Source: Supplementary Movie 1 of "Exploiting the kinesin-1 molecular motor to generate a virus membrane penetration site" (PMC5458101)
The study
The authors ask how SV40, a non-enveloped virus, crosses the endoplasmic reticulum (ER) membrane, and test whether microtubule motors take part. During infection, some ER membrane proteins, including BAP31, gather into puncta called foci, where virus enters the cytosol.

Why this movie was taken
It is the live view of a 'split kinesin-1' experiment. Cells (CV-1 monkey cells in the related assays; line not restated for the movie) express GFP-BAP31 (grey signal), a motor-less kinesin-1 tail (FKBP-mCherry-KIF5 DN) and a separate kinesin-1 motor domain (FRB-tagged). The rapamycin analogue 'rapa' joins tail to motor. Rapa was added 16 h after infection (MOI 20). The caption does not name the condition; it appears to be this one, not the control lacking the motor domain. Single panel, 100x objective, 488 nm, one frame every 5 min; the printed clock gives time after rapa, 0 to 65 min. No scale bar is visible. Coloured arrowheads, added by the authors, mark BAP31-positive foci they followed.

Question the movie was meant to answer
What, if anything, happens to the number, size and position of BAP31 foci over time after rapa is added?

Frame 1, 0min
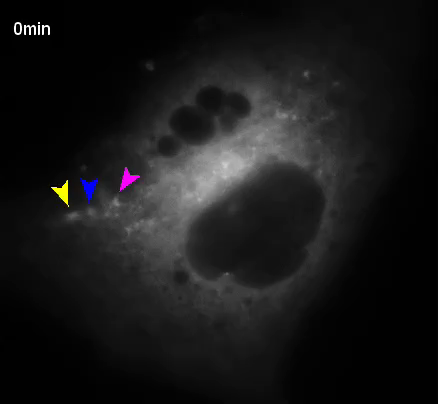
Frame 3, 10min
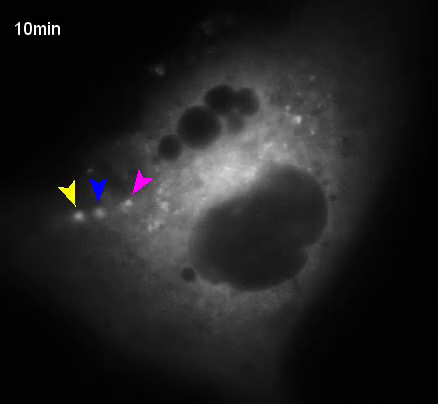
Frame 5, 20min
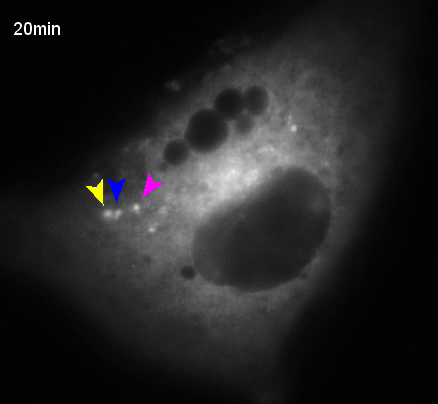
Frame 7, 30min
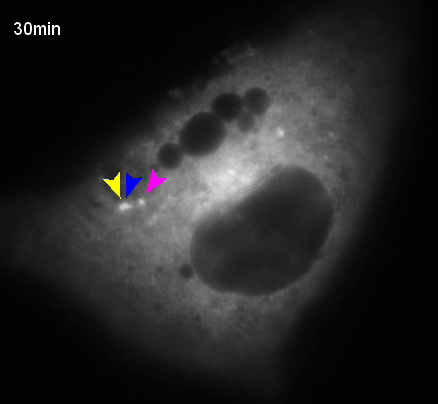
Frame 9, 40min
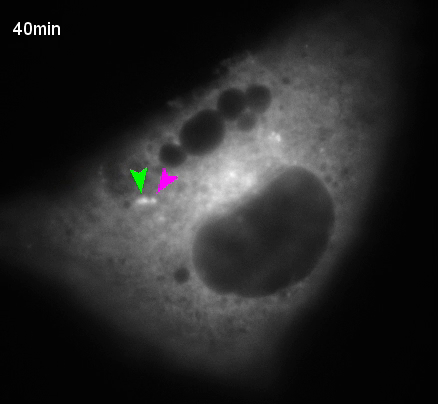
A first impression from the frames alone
The cell margin beside the vacuoles moves inward while the foci are converging. Two faint edge features, one outside the largest vacuole and one further along the margin, approach the vacuole chain from frame to frame. By eye, each moves inward by a noticeable fraction of the nucleus's length beyond the vacuole drift, and the dim band between edge and vacuoles narrows. The notes used vacuoles and nucleus as the drift reference, which would miss a shrinking periphery. Inference: margin retraction, cortical flow or cell contraction could carry peripheral ER and foci inward. It could also thicken the cell, contributing to the rise in widefield GFP signal. This rival to kinesin-1 pulling fits the unexpected inward direction. Against it, a faint punctum beside the arm was noted to move only with the vacuoles, so retraction may be regional. A rapa, light or kinesin effect on spreading is equally possible.

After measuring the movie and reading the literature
Virus-infected cell's edge shrinks while foci merge
In the one cell filmed, the visible edge of the endoplasmic reticulum signal pulls in by about a quarter of the nucleus's length while virus-linked spots merge, but the spots move in a different direction from that edge, and whether the shrinking helps them merge was not tested.

In the one cell available, the edge of the GFP-BAP31 signal does withdraw as the three marked foci draw together. What drives it is untested: there is no membrane marker, no control movie and no second cell.

A bright speck outside the vacuole chain moves 53.5 pixels, or 37.8 (roughly 6.6 micrometres) after nuclear drift, about a quarter of the nucleus's length. Its distance to the vacuole halves while vacuole and nucleus keep their spacing. The signal edge retreats too, even after equalising brightness, and cell brightening would shift a threshold outward, not inward. Two corrections to the first reader: only one of the two specks moves strongly, and other sides of the cell withdraw as well, while the right side nearly holds.

The interpretation is only partly supported. Between frames 1 and 5, relative to the nucleus, the margin speck moves right and down, but all three foci move right and slightly up along the arm; the second speck, 48 pixels from the outermost focus, moves about 7 pixels against that focus's 31. A smooth strain through the two specks and the vacuole predicts almost none of the foci's rightward motion. Speeds of margin and lead focus are uncorrelated, with low power.

Several measurements go against a clean separation. The outermost focus moves fastest, as contraction would give. Two foci and a neighbouring cluster fit a shared linear strain within 4-5 pixels, although the outermost focus and both specks do not. That cluster moved about 22 pixels in frames 1-3 before stalling. The margin speck and outermost focus both jump between frames 3 and 4. A local compression of the arm contributing to convergence thus remains possible.

Thickening is a poor account of the brightening: in-field signal rises 36%, whereas contraction conserves it, display scaling aside. Withdrawal of ER inside a still membrane is not excluded.

I found no margin analysis in the passages, figures and supplements examined; Fig. 5h crops most of the edge away. The authors count fusion in 17 of 23 motor cells and 1 of 10 controls, favouring a motor-dependent step without ruling out motor-dependent retraction. Loss of spread area after illumination is known in fibroblasts. What is left as new is one coincidence in one cell: real, probably ordinary, and a caution that focus displacement should be measured against local cytoplasm. I give motor-triggered retraction aiding fusion 6%.

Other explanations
1) Margin retraction or cortical flow carries the foci and makes them meet: about 15% as main cause; a partial contribution, especially a local compression of the arm, is not excluded. For: items a-d above. Against: direction, S2, failed prediction from the margin strain, and cluster stall in frames 3-5 while yellow moves 25 px in the nuclear frame. The authors count fusion in 17 of 23 motor cells and 1 of 10 controls; this favours a motor-dependent step but does not exclude motor-dependent retraction, since control margins are unseen.
2) The ER withdraws inside a stationary plasma membrane: about 20%. This channel has no membrane marker, so it is untested. Against, weakly: steep smooth edge, specks riding on it, lengthening vacuole.
3) Brightening, focus or display change imitates a moving edge: about 3%. Brightening would push a fixed threshold outward; normalised edges and a speck agree.
4) Contraction thickens the cell and explains the GFP rise: not supported as the main cause. In-field integrated signal rises 36% (498 to 678, frames 2 to 14) and within the nuclear outline 28 to 37.5; contraction alone conserves total signal. Expression, display scaling or material entering the field could do it; not resolved.
5) Whole-field drift: rejected; nucleus 16 px, S1 53.5 px.
6) Light, rapa or kinesin as the trigger of retraction: cannot be told apart here.

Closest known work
NEAREST: PMC4686977 (Knoll 2015; opened, passages): fluorescence illumination relaxes fibroblast traction and, within 15-30 min, reduces spread area. Same: edge withdrawal in imaged adherent cells on this timescale. Differs: continuous 60 s mCherry-filter light, soft gels, no virus, force relaxation. Left as new: only that such withdrawal occurs in this one cell during BAP31-focus fusion.
PMC5458101 (source; opened): same cell and fusion, no margin analysis. PMC8718804 (opened, passages): blue light alters PC3 motility with intensity; no edge retraction in what I read. PMC7759381 (opened, passages): ER, microtubules and F-actin co-move by dynein and actomyosin forces in frog egg extract; different system. PMC5484543 (opened, keyword search only): SV40 foci, Erlin and B12; no live or retraction passage returned. Abstract openings only: PMC3968126 (foci), PMC11217342 (microtubule control of contractility), PMC4766498 (fibroblast edge dynamics). Nine searches of open-paper titles and abstracts found no report of margin retraction during focus fusion.

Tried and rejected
A threshold nuclear mask was unstable (3,095-6,939 px); replaced by watershed (11,348-12,533 px). The 'UL-foci' ray and rays hitting the clock are invalid. S2 at frame 6 locked onto an arrow and was dropped. Block matching recovers margin flow, the visible positive control, but arrows and foci contaminate the arm, so its low arm flow is not used as evidence. Puncta at upper right also gather and move 39.8 px inward, but the upper-right edge retracts too, so they are no stationary-margin control. My earlier wording that the punctate cluster barely moves holds only from frame 3: net frames 1-6 it moves 24.3 px.

